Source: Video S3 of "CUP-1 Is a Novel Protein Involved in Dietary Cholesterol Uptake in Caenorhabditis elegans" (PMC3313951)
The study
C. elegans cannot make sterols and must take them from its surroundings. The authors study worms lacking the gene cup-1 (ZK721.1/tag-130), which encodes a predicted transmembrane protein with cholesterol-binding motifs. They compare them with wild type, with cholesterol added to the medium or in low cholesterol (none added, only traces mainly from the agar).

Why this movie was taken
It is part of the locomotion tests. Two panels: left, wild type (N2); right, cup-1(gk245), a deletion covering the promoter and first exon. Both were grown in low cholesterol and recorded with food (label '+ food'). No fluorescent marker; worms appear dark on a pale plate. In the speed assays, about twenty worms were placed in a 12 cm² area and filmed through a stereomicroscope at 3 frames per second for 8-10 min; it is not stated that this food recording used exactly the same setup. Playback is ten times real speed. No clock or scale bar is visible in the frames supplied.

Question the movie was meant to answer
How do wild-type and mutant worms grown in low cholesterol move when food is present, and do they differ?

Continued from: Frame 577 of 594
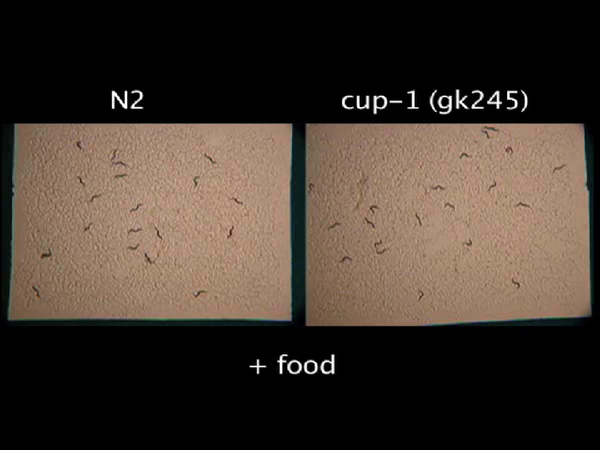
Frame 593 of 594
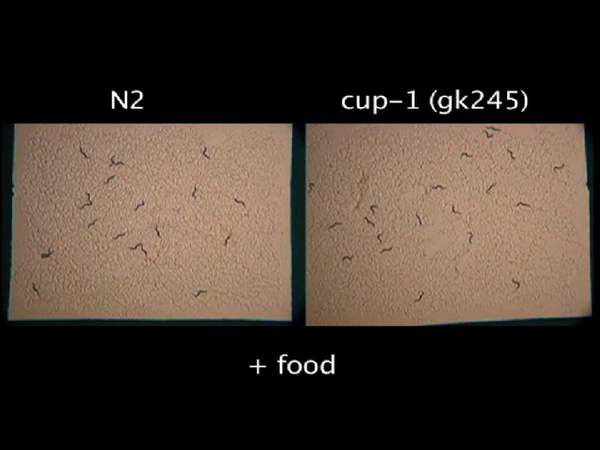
Wild-type worms keep making and breaking contacts by crawling, as the film ends. Of the three that had met in the upper lawn, one leaves by nearly a body length while two stay touching. Another runs down to overlap a neighbour, and a mid-lawn worm advances about a length. The left-edge and bottom worms barely move.

Mutants again release bends without a lasting run. The upper hooked worm tightens into a ring, then opens into a crawling wave almost in place. Two mid-lawn worms reorient within about half a length, and a touching left-hand pair separates by short moves. Most others stay put.

Over the film, both strains bend, coil and crawl, but mutants travel far less: about eight stay within half a body length of their starting points, while others creep, several by two to six body lengths, more slowly than wild type. Paralysis is unlikely; stronger dwelling, quiescence in still worms, or weak motor drive remain possible. In the authors' companion films without food, mutants are also slower than wild type, with or without added cholesterol, so slowing by food cannot be the whole cause. CUP-1 loss might act through sterol supply to hormone or neural signalling, but the films do not test this.

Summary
*C. elegans* crawls when motor neurons contract body-wall muscle on alternate sides, sending bends along the body. On food, other work shows that dopaminergic touch neurons slow well-fed worms [PMC2836364], while serotonin and PDF stabilise dwelling and roaming respectively [PMC8660023]. No clock is visible, so times are frame numbers, at ten times real speed. Wild-type worms repeatedly turned body waves into runs of one body length or more (183, 247, 433, 577). They met and usually separated (265–283, 313–335, 519–549), and some folds ended in travel, as in omega turns (229, 313, 549). Their travel was not constant: the typical worm covered nearly a body length per 20 frames from 229 to 361, and about half that before and after. The typical *cup-1* worm covered about a tenth of a body length in the same time. About eight mutants stayed within half a body length of where they began; others crept, several by two to six body lengths, and when moving were about 0.6 times as fast as moving wild type. Some mutant coils lasted: one ring until about 191, and another from about 405 to 468, partly re-closing from about 483 to 515. Bending and release persisted, so what looked reduced was how many worms moved and how fast.

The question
The two strains differ clearly in these recordings. Wild type crawls on food, with pauses, and its worms redistribute across the lawn (compare 159, 265, 361, 473 and 593). In those frames about eight mutants occupy the same places, while the rest, from the outer side to the left-hand cluster, move slowly. The movie therefore answers the question descriptively: mutants move less on food, with one plate per strain. It cannot separate dwelling, quiescence and weak motor drive. The companion films without food narrow the cause: typical mutant displacement was about 0.6 of wild type in low cholesterol and about 0.3 with cholesterol added, against about 0.2 here. A defect thus remains without food and is not removed by added cholesterol in those single plates; food probably deepens it. None of this shows that loss of CUP-1 function is the cause.

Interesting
1. Some mutants coil for long or repeatedly (159–191, 405–515). Tight coils filled about 7% of tracked mutant time against about 1% in wild type, whose longest lasted about 11 frames. Turn termination or inhibitory motor control could be altered. Confidence is high for this pair of plates, low on mechanism. Count coil durations in more worms, then image motor-neuron and muscle calcium, with cholesterol added or *cup-1* restored.

2. Mutants vary: three in the left-hand cluster and several elsewhere hold position from 159 to 593, while others travel several body lengths. This could reflect separate states, local food differences or ill health. Confidence in the variation is high; the cause is unknown. Track individuals for longer, score pharyngeal pumping and touch responses, and move worms to uniform lawns.

3. Moving mutants are slow but can keep going. One slides over its neighbour (216–282), then creeps about five body lengths across the lower lawn by 593. Weak or slowed body waves would fit better than bouts that merely end early. Confidence is moderate. Measure bend frequency, wave speed, bout length and reversals on and off food, and test dopamine, serotonin and PDF mutants in the *cup-1* background.

